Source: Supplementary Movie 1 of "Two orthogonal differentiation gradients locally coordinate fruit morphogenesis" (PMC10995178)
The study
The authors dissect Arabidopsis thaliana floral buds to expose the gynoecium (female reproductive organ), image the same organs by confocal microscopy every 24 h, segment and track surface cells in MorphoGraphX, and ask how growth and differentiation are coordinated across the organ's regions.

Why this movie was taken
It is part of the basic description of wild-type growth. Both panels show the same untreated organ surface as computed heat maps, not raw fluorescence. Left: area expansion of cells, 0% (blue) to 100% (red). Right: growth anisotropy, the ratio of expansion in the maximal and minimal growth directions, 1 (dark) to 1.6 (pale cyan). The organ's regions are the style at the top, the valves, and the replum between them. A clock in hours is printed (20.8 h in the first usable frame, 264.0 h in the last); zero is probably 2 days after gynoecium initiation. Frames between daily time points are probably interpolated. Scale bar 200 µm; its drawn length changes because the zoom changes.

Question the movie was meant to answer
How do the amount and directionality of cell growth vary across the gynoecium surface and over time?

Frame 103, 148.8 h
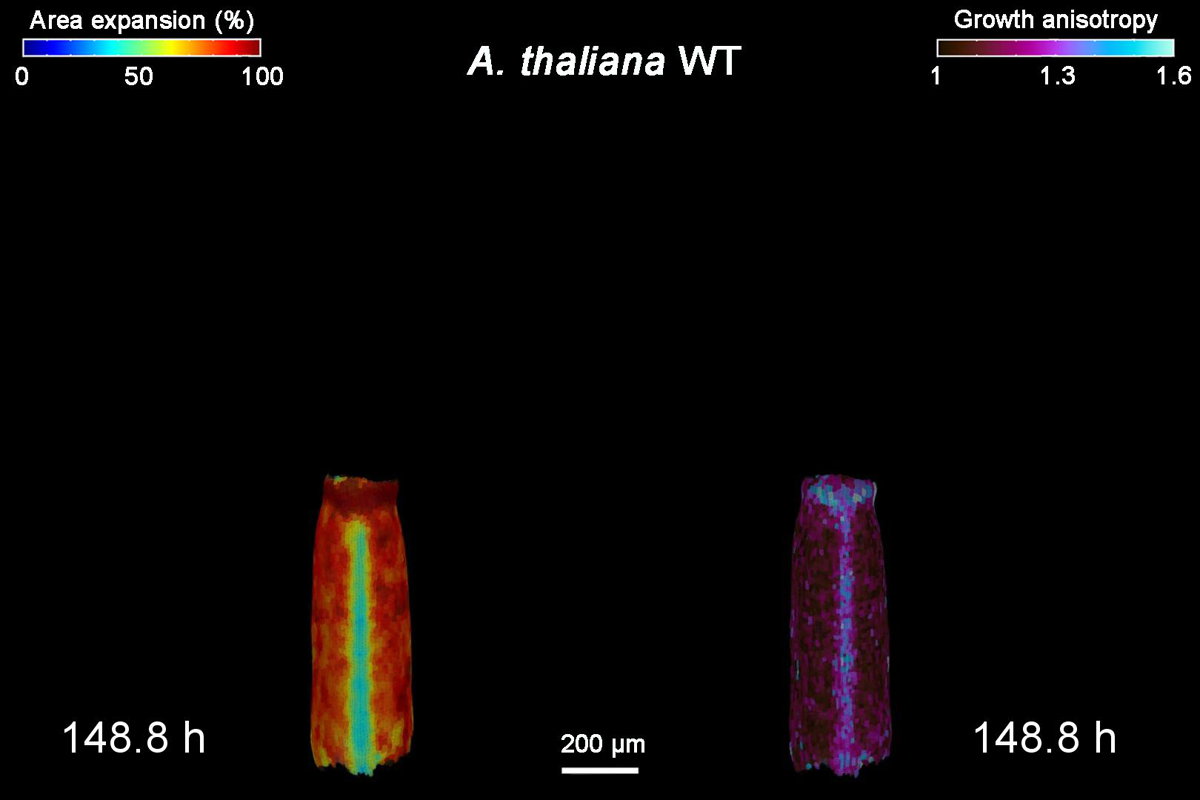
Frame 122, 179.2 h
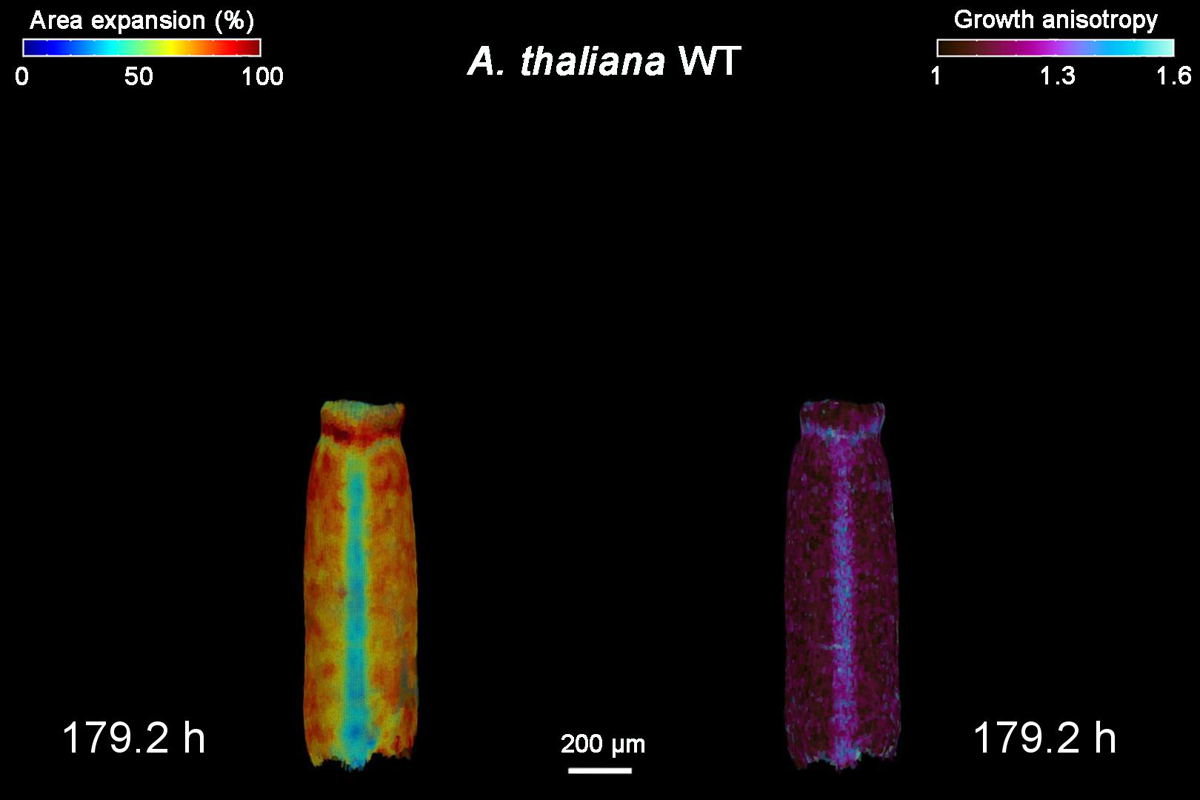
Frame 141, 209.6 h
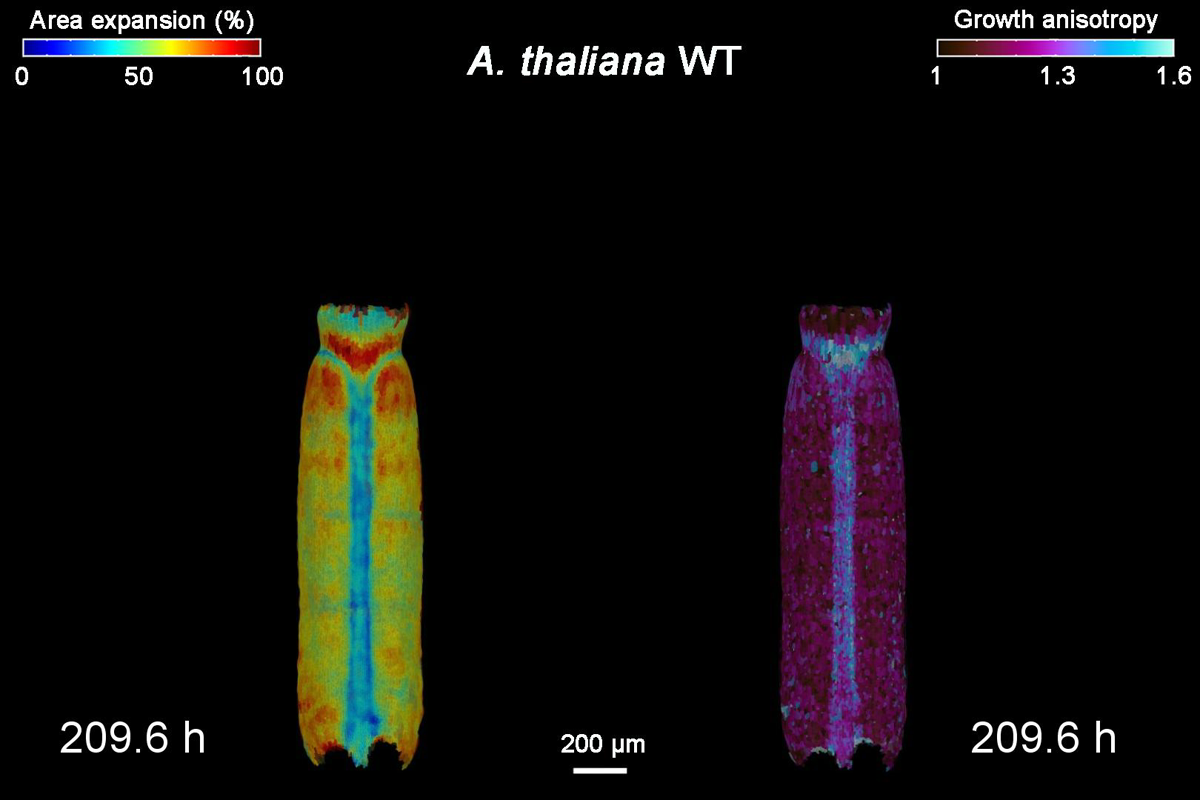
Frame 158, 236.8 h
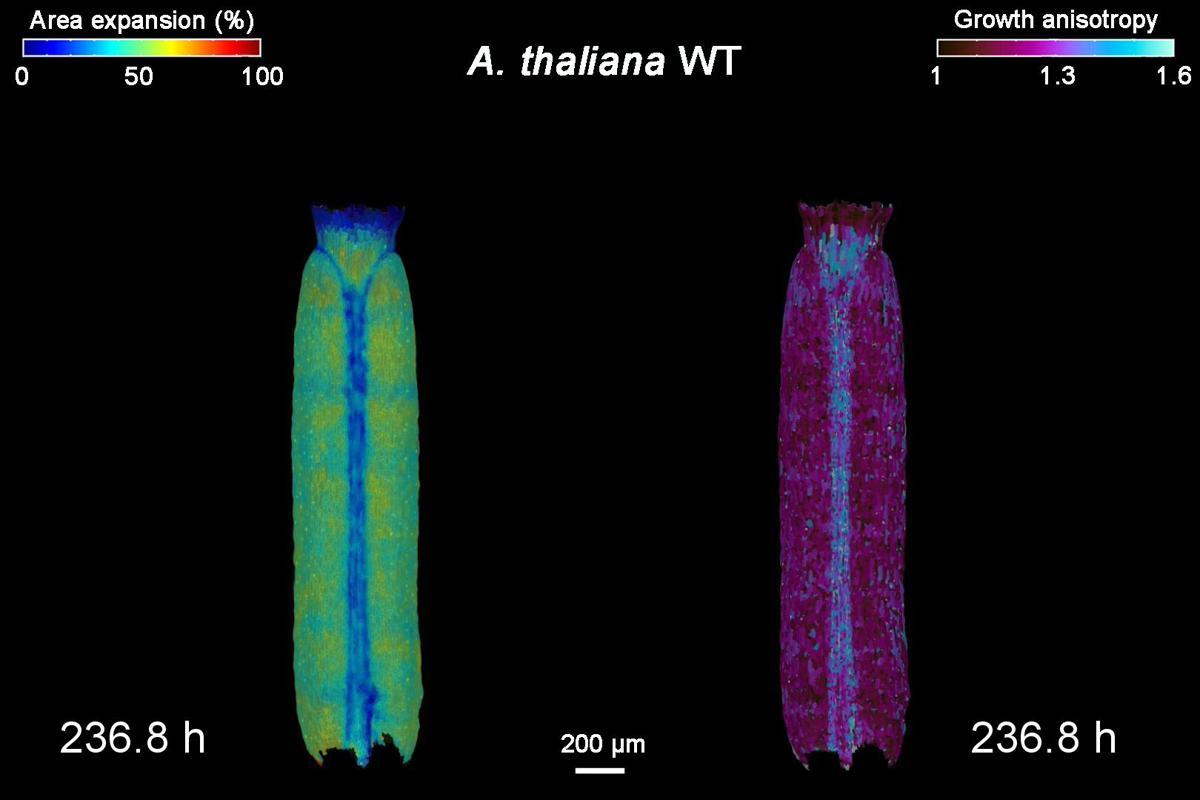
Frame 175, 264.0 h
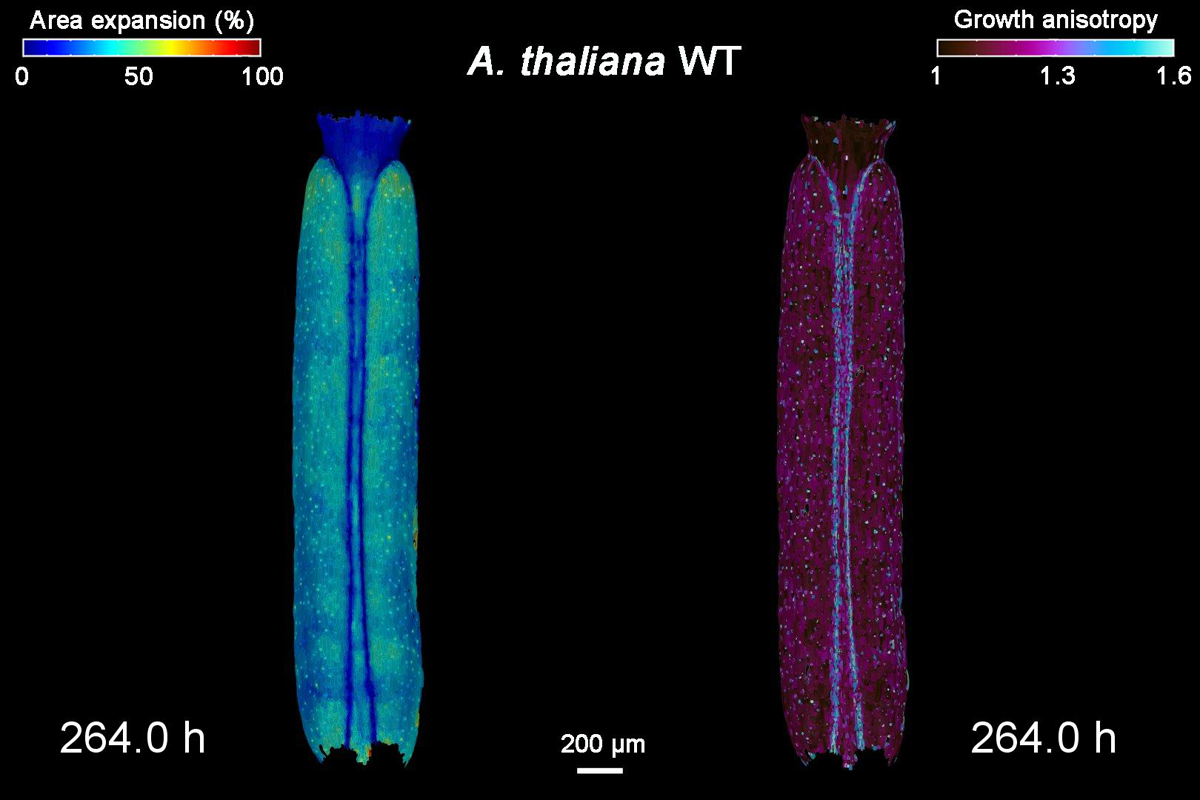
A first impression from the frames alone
Directional growth rebounds at the style base after falling. The frames show style anisotropy fading to modest values around 166-179 h, then rising at the base to high or maximal values by 200-214 h while area growth remains fast and the upper style stays nearly isotropic. A single irreversible loss of directional restraint does not account for this. Inference: the same cells may realign wall reinforcement, neighbouring slow boundary tissue may constrain their widening, or different cells may have come to occupy the zone.

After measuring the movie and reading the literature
Lower style cells regain strongly directional growth
In the one Arabidopsis flower organ shown, tissue at the base of the style first grows mostly lengthwise, then more evenly, and then for about a day or two strongly lengthwise again, as it grows faster in length and slower in width.

Three limits come first: one organ, tissue positions and not cell lineages, and no view of microtubules or walls. Within them the observation is confirmed and its explanation is partly supported.

The style is the neck of the Arabidopsis female organ. The first reader saw its lengthwise growth bias fade and then return at its base, and asked whether the same cells recover it or others move into view.

The movie holds one real map per day; the rest are cross-fades. In the real maps the best anisotropy in the lower style is 1.39 at 144 h, at most 1.34 at 168 h, 1.35 at 192 h and 1.59, the display ceiling, at 216 h.

To test the refuter, points on the midline were carried back by undoing each day's lengthwise growth, using Supplementary Movie 3. Of 17 positions, 7, all in the lower style, rose by more than 0.1 between 168 and 216 h. The point 200 um below the rim went 1.58, 1.35, 1.27, 1.32, 1.59, 1.38 from 120 to 240 h, and its late rise survived all 500 perturbed runs. Cell replacement alone is therefore unlikely. Optical flow agrees only roughly.

Several measurements temper this. The valve also rose, from 1.07 to 1.22, and the replum from 1.18 to 1.27, about half the wedge's gain or less. The 220 um point had not risen by 192 h. Mid-style tissue at 100 um rose late, to 1.31 at 240 h, without a length surge; only the top 60 um stayed near 1.05.

The components suggest a cause. At 200 um, lengthwise growth goes from 45 to about 80% and sideways growth from 19 to about 9% (168-216 h). Length is the larger part in 6 of the 7 positions, or 5 of 7 if held at the colour ceiling; in the lowest, lost widening dominates. This fits a growth wave reaching the style base as widening fades. The slow arch and wall realignment are untested.

The source paper contains much of this. Fig. 1b displays the wedge, Fig. 2d,e show the lengthwise growth peak travelling down, and the text calls it a late basipetal gradient. Fig. 1e pools the whole style over three series and is nearly flat; the passages read do not mention a rebound. Eldridge et al. report lengthwise style clones but no late-phase rates.

What remains new is small: the fall and return in the same tissue. Lineages in the deposited meshes of all three series would decide it.

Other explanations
1) Cell replacement in the zone (the stated refuter): back-tracked tissue at the 200 um point rose from 1.23-1.29 to 1.56-1.59 in 500 of 500 jittered runs, and Movie 2 shows almost no style divisions at 216 h. The tracking is of midline positions with a few pixels' uncertainty, not cells. The band does move into more proximal tissue, so replacement contributes to the fixed-zone appearance. As full explanation about 10%.
2) General late rise from fading sideways growth: seen in valve (1.07 to 1.22) and replum (1.18 to 1.27); it could supply up to about half of the wedge's rise of 0.32 and most of it at 280 um. As main cause about 15%.
3) Slow arch restricting widening: arch visible at 192-216 h; untested, and widening also falls away from it. As main cause about 10%.
4) Wall or microtubule realignment in the same cells: untested by any movie and compatible with the best explanation.
5) Artefact of morphing, colour scale or a longer interval: present in the daily maps and in Fig. 1b, and valve area growth is the same at 192 and 216 h (74 and 75%). About 5%.

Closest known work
Nearest: PMC10995178 (source, opened). Same data; displays the 11 DAI anisotropic wedge in Fig. 1b and reports the style's longitudinal growth wave. Left as new: only the fall and return of anisotropy in the same tissue position, and its split into length and width.
PMC5047655 (Eldridge 2016, opened, selected passages): style clones elongated along the organ axis (Arabidopsis L/W 3.1), model inhibits widening in the style; end-point clones, late-phase rates not analysed, no loss and return in passages read.
PMC12643530 (opened, selected passages): cites apical-basal anisotropic style growth; no time course in passages read.
PMC10881398 (opened, selected passages): SEC/SPY needed for style elongation; no growth tracking in passages read.
PMC12222402 (opened, selected passages): imaging protocol.
Searches 21, 22, 28, 29, 34-36 found no title or abstract reporting such a rebound.

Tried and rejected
Interpolated frames as data: rejected, cross-fades. Optical flow alone: disagrees between channels by up to 9 px at 168 h, kept as a rough check. "Rise above 0.1" as a specific test: not specific, the valve control also exceeds it. Claim that all upper style stays isotropic: narrowed, the 100 um position rises at 240 h. Movie 4 as an anisotropy control: does not show that quantity. Fig. 2e as replication: plots longitudinal growth only. Deep-blue mediolateral values are read only as near zero. Off-midline strips were not tracked. First plotting attempt failed on a library import.

